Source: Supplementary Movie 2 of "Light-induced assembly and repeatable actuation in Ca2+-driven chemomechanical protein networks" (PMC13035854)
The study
The authors purify Tcb2, a calcium-binding protein from the ciliate Tetrahymena thermophila made in E. coli, and mix it with calcium held by the light-sensitive chelator DMNP-EDTA. Patterned 365 nm light cuts the chelator and frees calcium where it falls. There are no living cells in the sample.

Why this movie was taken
It belongs to the tests of repeated light pulses. The closing section is labelled "Pulsed illumination repeats over 150 cycles (d = 50 µm)", d being taken as the diameter of the lit circle. The paper's standard pulse cycle is 1 s light, 29 s dark. Images are label-free transmitted light (DIC in the paper). Left: image alone. Right: same field with a clock in seconds, blue velocity arrows from particle image velocimetry (key 0.5 µm/s) and a printed "active width"; the paper defines such a width as the radial extent moving faster than 0.2 µm/s. Scale bar 50 µm. The last clock reading is 4489 s. Unsure: earlier sections may show other circle sizes or experiments, including added microspheres.

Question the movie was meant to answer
How does the protein solution in and around the lit circle respond to each light pulse, and does that response change over many cycles?

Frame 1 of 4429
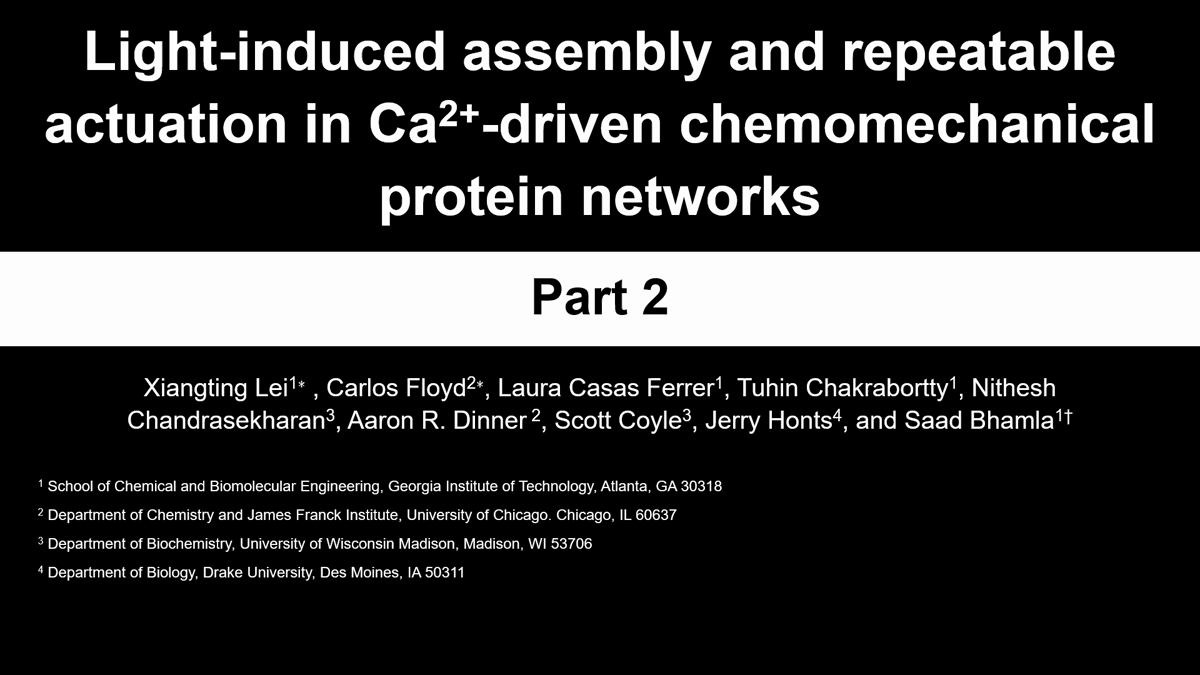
The system is a cell-free protein solution built around Tcb2, a calcium-binding protein that Tetrahymena normally keeps in its cell cortex. Tcb2 belongs to the EF-hand family, whose members change shape when calcium occupies their binding loops. In other work, calcium-loaded Tcb2 joins into networks that can contract, with calcium binding rather than ATP-burning motors as the trigger. Here DMNP-EDTA holds the calcium tightly until 365 nm light cuts it, so free calcium should rise first inside the lit circle. In the dark, diffusion and capture by uncut chelator outside should lower it again, probably letting Tcb2 release calcium and the network relax or come apart.

The experiment asks whether each pulse assembles protein, pulls or pushes material around the circle, and then resets. Over many cycles the response could hold steady, fade as intact chelator and its calcium are used up, or change as network accumulates. Velocity arrows will report the motion, though moving material alone cannot separate contraction of the network from fluid flow around it.

No sample is visible yet: this frame is a title card, so the state of the protein is unknown. Its words "repeatable actuation" are the authors' claim, which the later frames must test.

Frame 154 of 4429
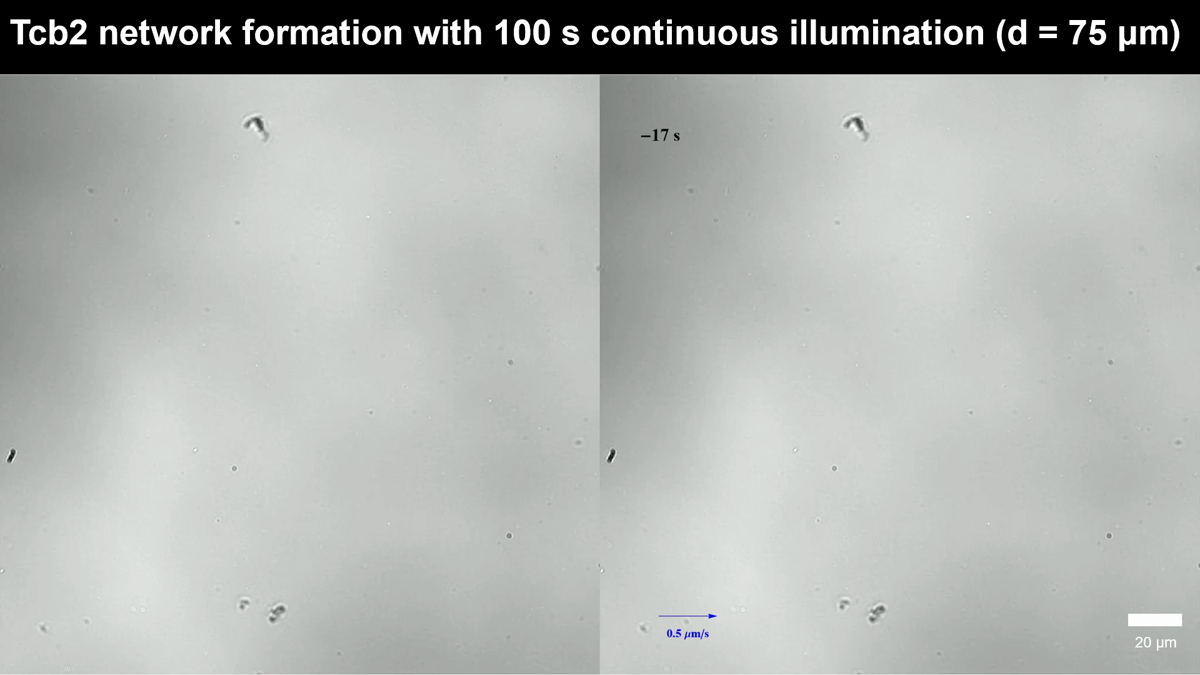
Tcb2 is still in its resting state, probably as dispersed molecules, because the chelator is intact and holds free calcium too low to drive assembly. The clock reads −17 s, presumably counted from the start of illumination, and the solution shows no fibres, mesh or dense disc. Dissolved protein bends light too evenly to give DIC contrast, so a blank field cannot exclude small oligomers. The few clumps and scattered specks were there before the light, so they are not products of this exposure; they may be old aggregates or debris, and could later serve as tracers of flow. No velocity arrows are drawn, which fits a still fluid, though arrows may simply be omitted before light.

The first test is not pulsed, as my opening note implied: a 75 µm circle will be lit continuously for 100 s. Sustained release should show how far assembly can go without dark recovery, a useful reference for the pulses.

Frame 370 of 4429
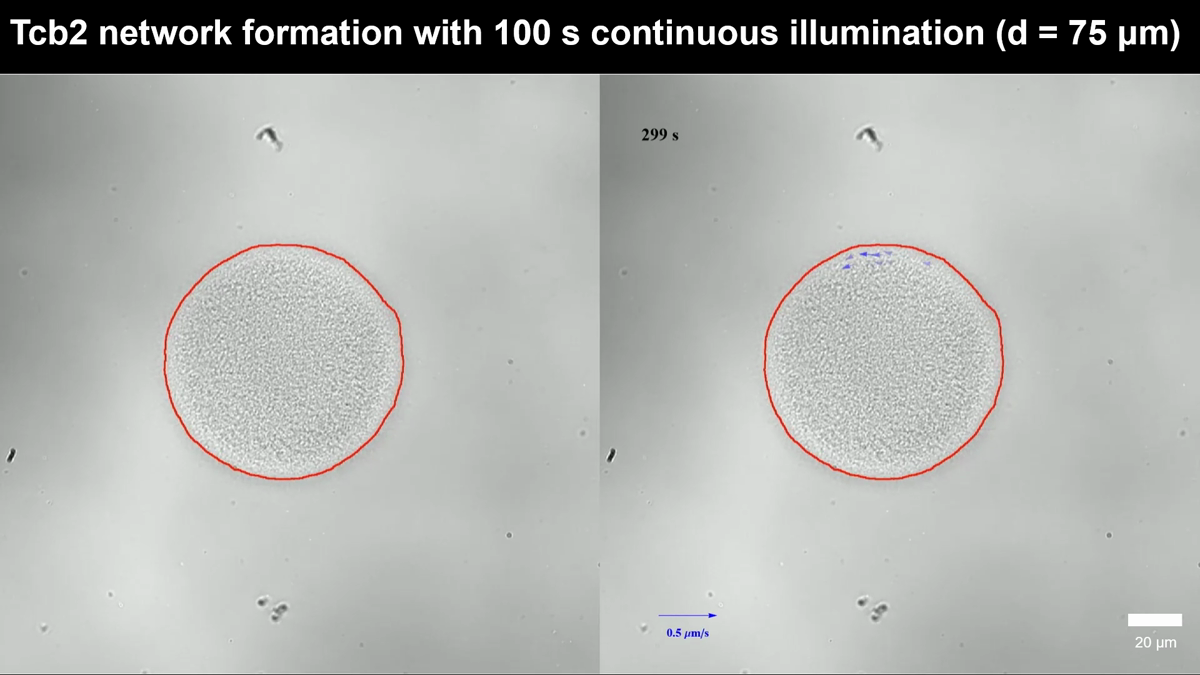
Tcb2 assembles into a granular network as freed calcium spreads from the lit circle, and it largely stays assembled after the light ends. At 7 s the young network barely exceeds the lit area and contracts as a whole, with arrows converging on its centre at up to about 0.5 µm/s. Growth then slows: its width is about 1.3 times the lit circle at 21 s, 1.75 at 71 s and 1.85 at 95 s, as expected if calcium diffuses outward and is captured by intact chelator and Tcb2. By the printed bar the circle is only about 57 µm wide, not 75, so these ratios are safer than sizes.

By 21 s inward motion is confined to a ring behind the advancing front. The front therefore probably grows by recruiting protein, while newer network behind it contracts and older network stiffens or has used up its capacity to shorten. The ring becomes patchy from about 45 s although the light is still on, so calcium release alone does not sustain it.

In the dark the network narrows by about a sixth, over half of that by 121 s, with inward arrows along one side of the rim at 109 s. Partial edge retreat around a stable core is also known from other work [PMC12661445]. About 200 s of darkness does not clear it, which weakens my expectation of dark recovery.

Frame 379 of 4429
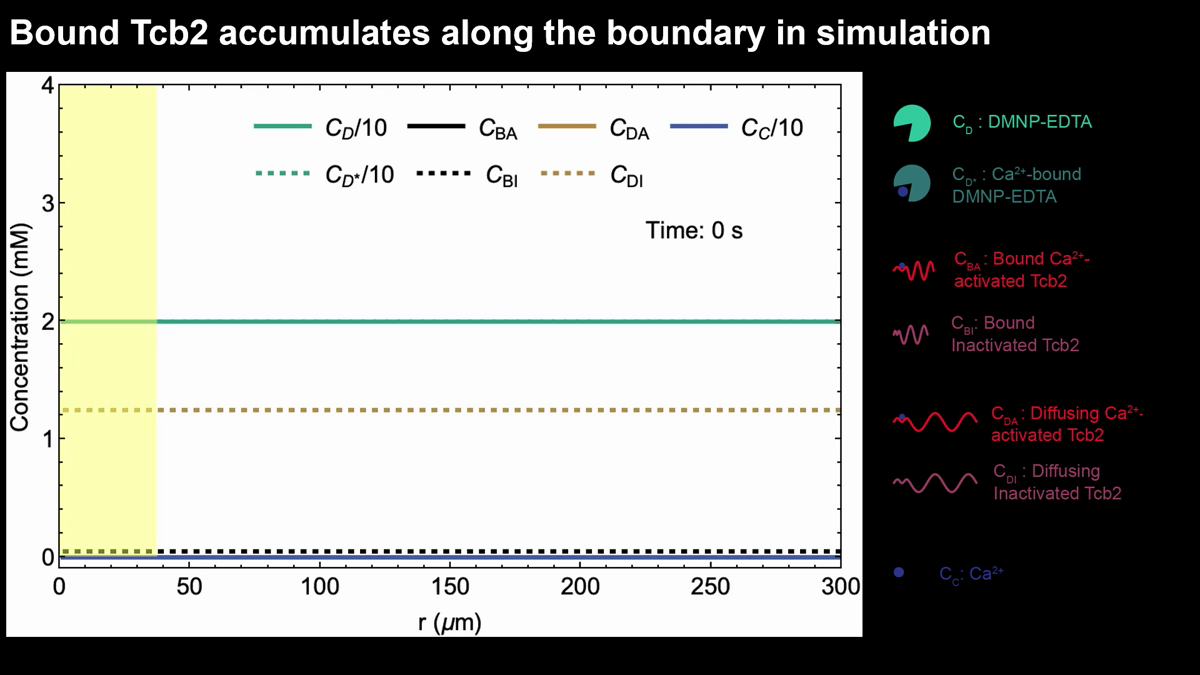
The movie now moves from the sample to a calculation, so this frame shows what the authors assume about Tcb2, not what the protein did. At 0 s the model is uniform, with about 1.25 mM Tcb2 diffusing without calcium, about 0.05 mM already bound into network, and essentially no calcium-activated Tcb2 or free calcium. The lit zone ends near 37 µm from the centre, matching the 75 µm circle. Chelator sits at 20 mM once the tenfold scaling is undone; the calcium-loaded form has no separate curve, and probably lies beneath it, since light needs loaded chelator to free calcium.

The model treats calcium binding and network membership as separate states. Tcb2 that has lost calcium can therefore remain bound, one possible reason the real network outlasted the light. The title's boundary accumulation would probably mean that fresh Tcb2 diffusing inward is captured at the calcium front, but nothing has moved yet.

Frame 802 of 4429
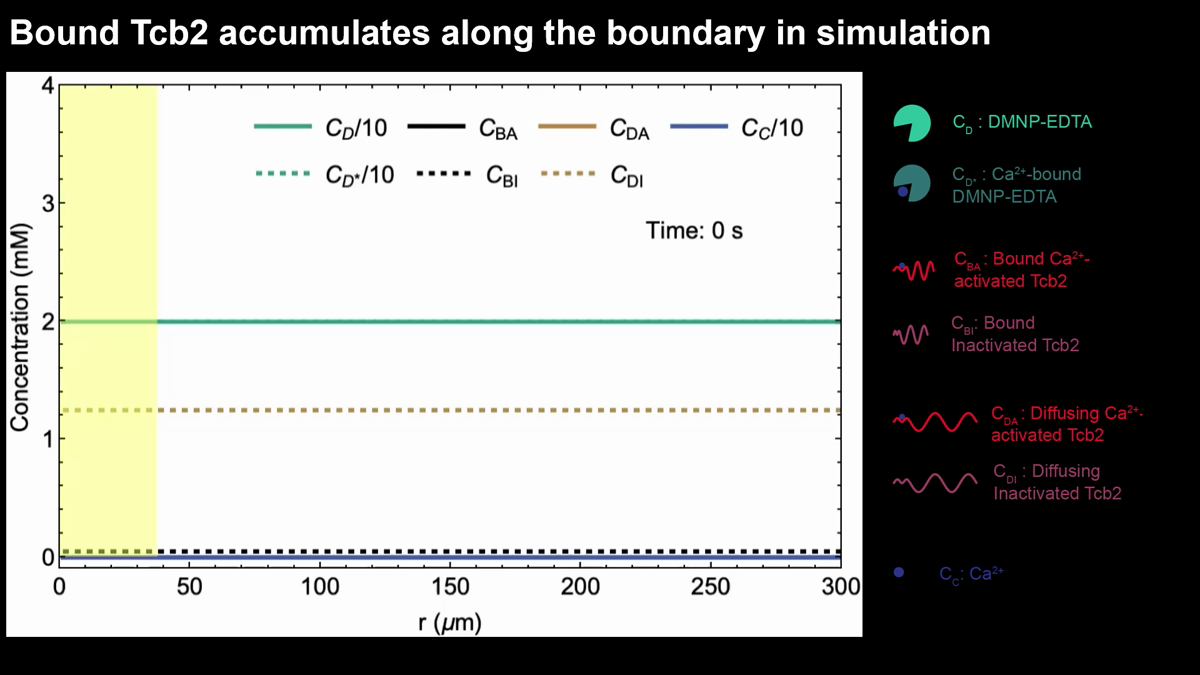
In the calculation, calcium drives nearly all Tcb2 near the light into bound, activated network, then leaves it bound but inactive once calcium is recaptured. The calcium front slows as in the sample, reaching about 88 µm at 26 s and 103 µm at 82 s. Activated network peaks behind it near 70 µm, with depletion just outside the front. Capture of fresh Tcb2 or inward transport of network could both produce this pattern. By 140 s free calcium and activated Tcb2 are near zero, but the ring persists, fading slowly to 292 s before the clip restarts. This supports inactivation that leaves much of the network bound.

Inactive Tcb2 also binds far from the light, so in this model binding does not require calcium.

I should refine my chelator reading: the two forms did overlap, at about 20 mM each, but their labels may be swapped. The solid curve vanishes in light and peaks at the front, like calcium-loaded chelator; the dashed one recovers incompletely, like free chelator consumed capturing calcium.

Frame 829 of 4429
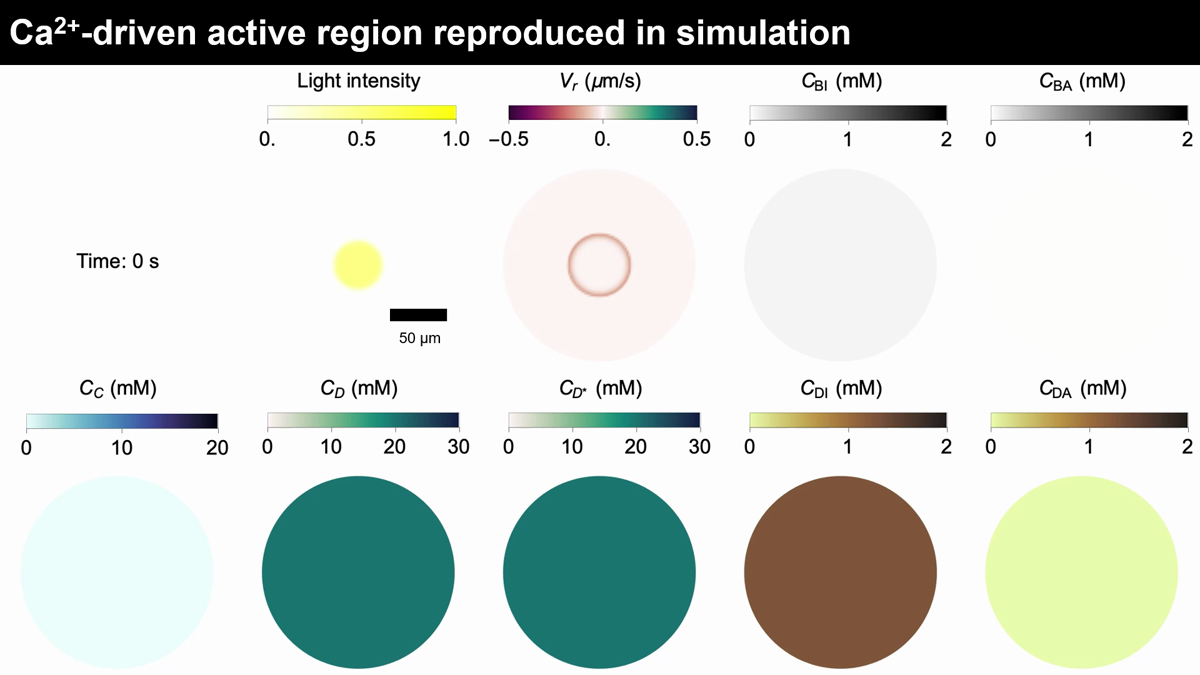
The calculation now adds mechanics to the chemistry, asking whether calcium-activated network should pull Tcb2 inward and where. It restarts from the same resting state: about 1.25 mM diffusing Tcb2, a little bound but inactive Tcb2, both chelator forms near 20 mM, and no visible free calcium or activated protein. The lit circle is smaller, about 45–50 µm across, close to the size used in the long pulse series.

Even so, the model already has a thin ring of slow inward motion just outside the light. Because no activated Tcb2 is visible to drive it, the velocity map is probably slightly ahead of the concentration maps, so I would not read this as motion before calcium. A ring does fit contractile stress: pull balances inside a uniform network but not at its edge, where passive network is dragged inward. The real network's inward-moving rim at 21 s looked similar.

Separate chelator maps should soon test my suspicion of swapped labels.

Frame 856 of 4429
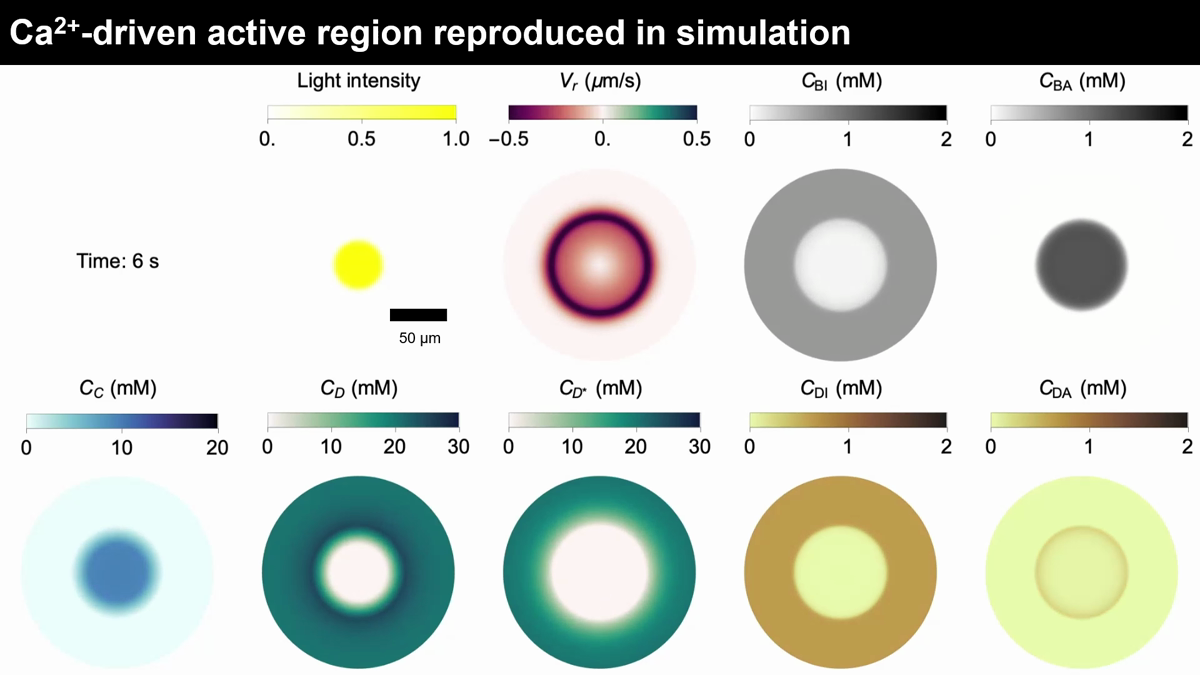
In the calculation, calcium switches the network to contraction well beyond the light within 6 s. Free calcium reaches about 10 mM and spreads past the lit circle, and activated bound Tcb2 (about 1.3 mM) fills a disc roughly 80 µm across. Inward speed rises from zero at the centre to 0.5 µm/s or more at a ring just outside that disc, then falls off. This refines my ring idea: the whole activated disc shortens, and its edge drags in passive network. The front has advanced about 18 µm, faster than material moves inward, so it spreads by calcium diffusion and local conversion. Total Tcb2 is still similar inside and outside, so transport has concentrated little of it yet.

Far from the light, about 0.8 mM inactive Tcb2 has bound, again without calcium.

C_D is cleared by light but enriched around the front, like calcium-loaded chelator. C_D* is depleted over a wider area, like free chelator. The chemical roles I assigned hold, but these symbols alone cannot show whether the earlier labels were swapped.

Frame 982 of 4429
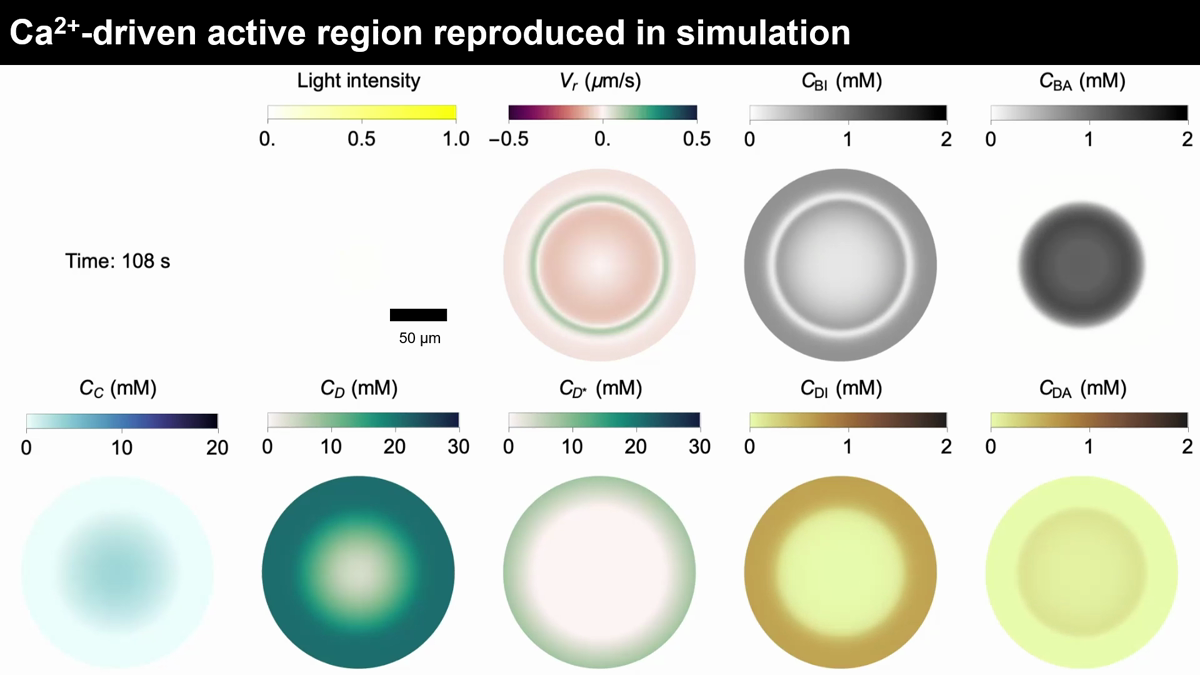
In the calculation, the active Tcb2 network keeps gathering protein while lit, then begins to switch off from its rim once calcium release stops. Its radius grows from about 40 to 54 µm by 88 s, ever more slowly, while inward speed at the edge falls to roughly 0.2 µm/s. The rim becomes denser than the centre and a gap in bound protein opens just outside it. That gap favours inward dragging of network over local conversion alone as the source of the earlier ring.

By 108 s, with the light off, central calcium has dropped from about 8 to 3–4 mM and calcium-loaded chelator is refilling the circle. Inactive bound Tcb2 rises first inside the rim, where calcium is lowest. A narrow ring there now moves outward, probably as crowded network relaxes into the gap, while the still-active interior keeps contracting slowly. Free chelator is depleted nearly to the model's boundary, so its reserve for repeated resets looks limited.

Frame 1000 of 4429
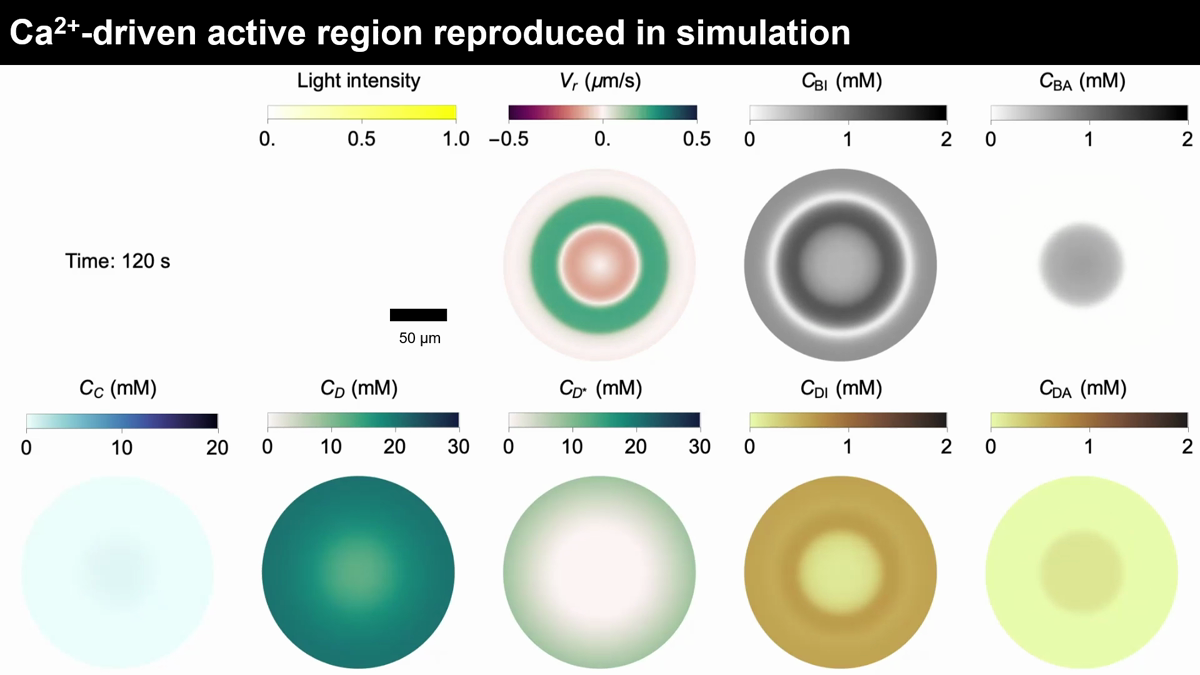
In the calculation, the active Tcb2 network shuts down from the rim inward as chelator recaptures its calcium. In 12 s the active disc shrinks from about 55 to 37 µm in radius, faster in the second half. Central calcium falls below about 1 mM, calcium-loaded chelator refills the circle, and free chelator creeps back in from the periphery, a partial recovery of the reserve I called limited.

Motion follows chemical state closely. The still-active core contracts slowly, while the newly inactive annulus around it, about 25 µm wide, moves outward at roughly 0.3 µm/s. This strengthens the relaxation idea: without active stress, compressed network can probably push outward, though the gap outside is not yet visibly filled.

In the core, inactive bound Tcb2 rises roughly as active bound Tcb2 falls, so calcium loss there mainly switches network off without dissolving it. At the rim, bound Tcb2 seems to drop as unbound inactive Tcb2 rises, suggesting some release.

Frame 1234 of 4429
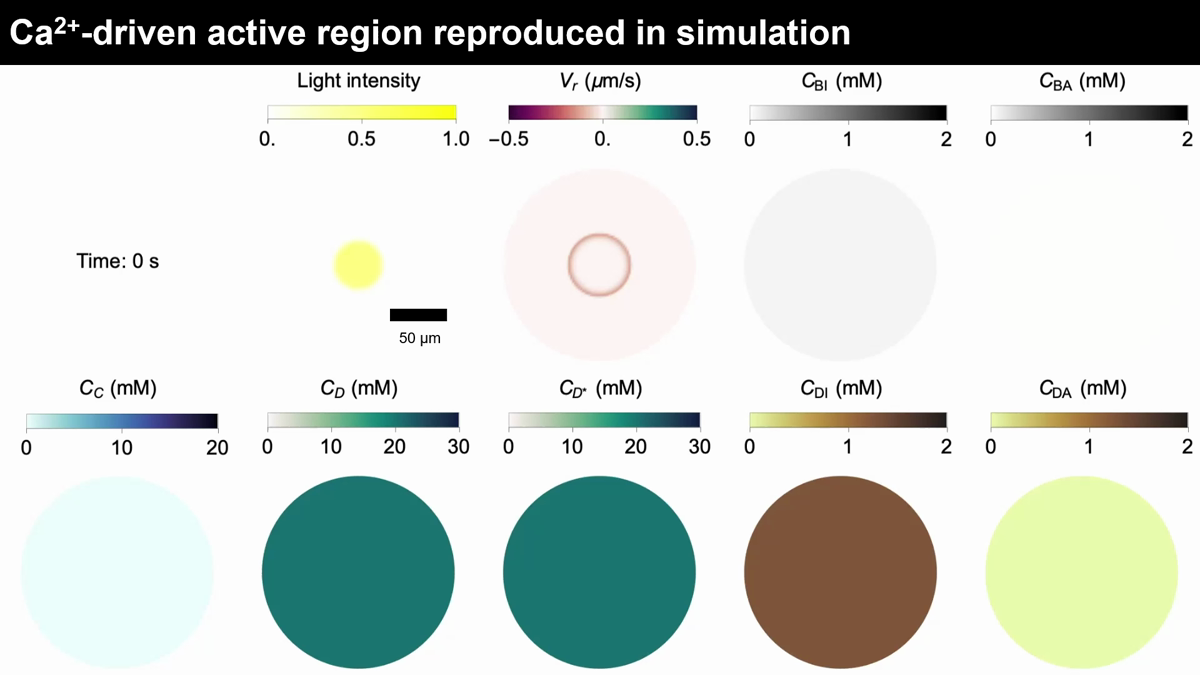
In the calculation, the whole Tcb2 network relaxes outward once calcium is recaptured, but it does not return to its starting state. By 152 s free calcium and activated Tcb2 are gone, and even the former core moves outward, at roughly 0.15 µm/s, slowing nearly to rest by 216 s. The gap outside the rim fills over the same period, as the relaxation idea predicted. It keeps evening out after motion has almost stopped, so binding of diffusing inactive Tcb2 probably helps. A dense ring of inactive network still remains at 272 s, a memory a second pulse would inherit. The real 75 µm network instead narrowed in the dark, so this recoil remains unconfirmed in the sample.

Calcium-loaded chelator returns to about 20 mM, whereas free chelator reaches only about 10–13 mM, apparently resupplied from beyond the mapped area. Repetition would therefore erode calcium capture before calcium supply. The final uniform state is the clip restarting, not recovery.

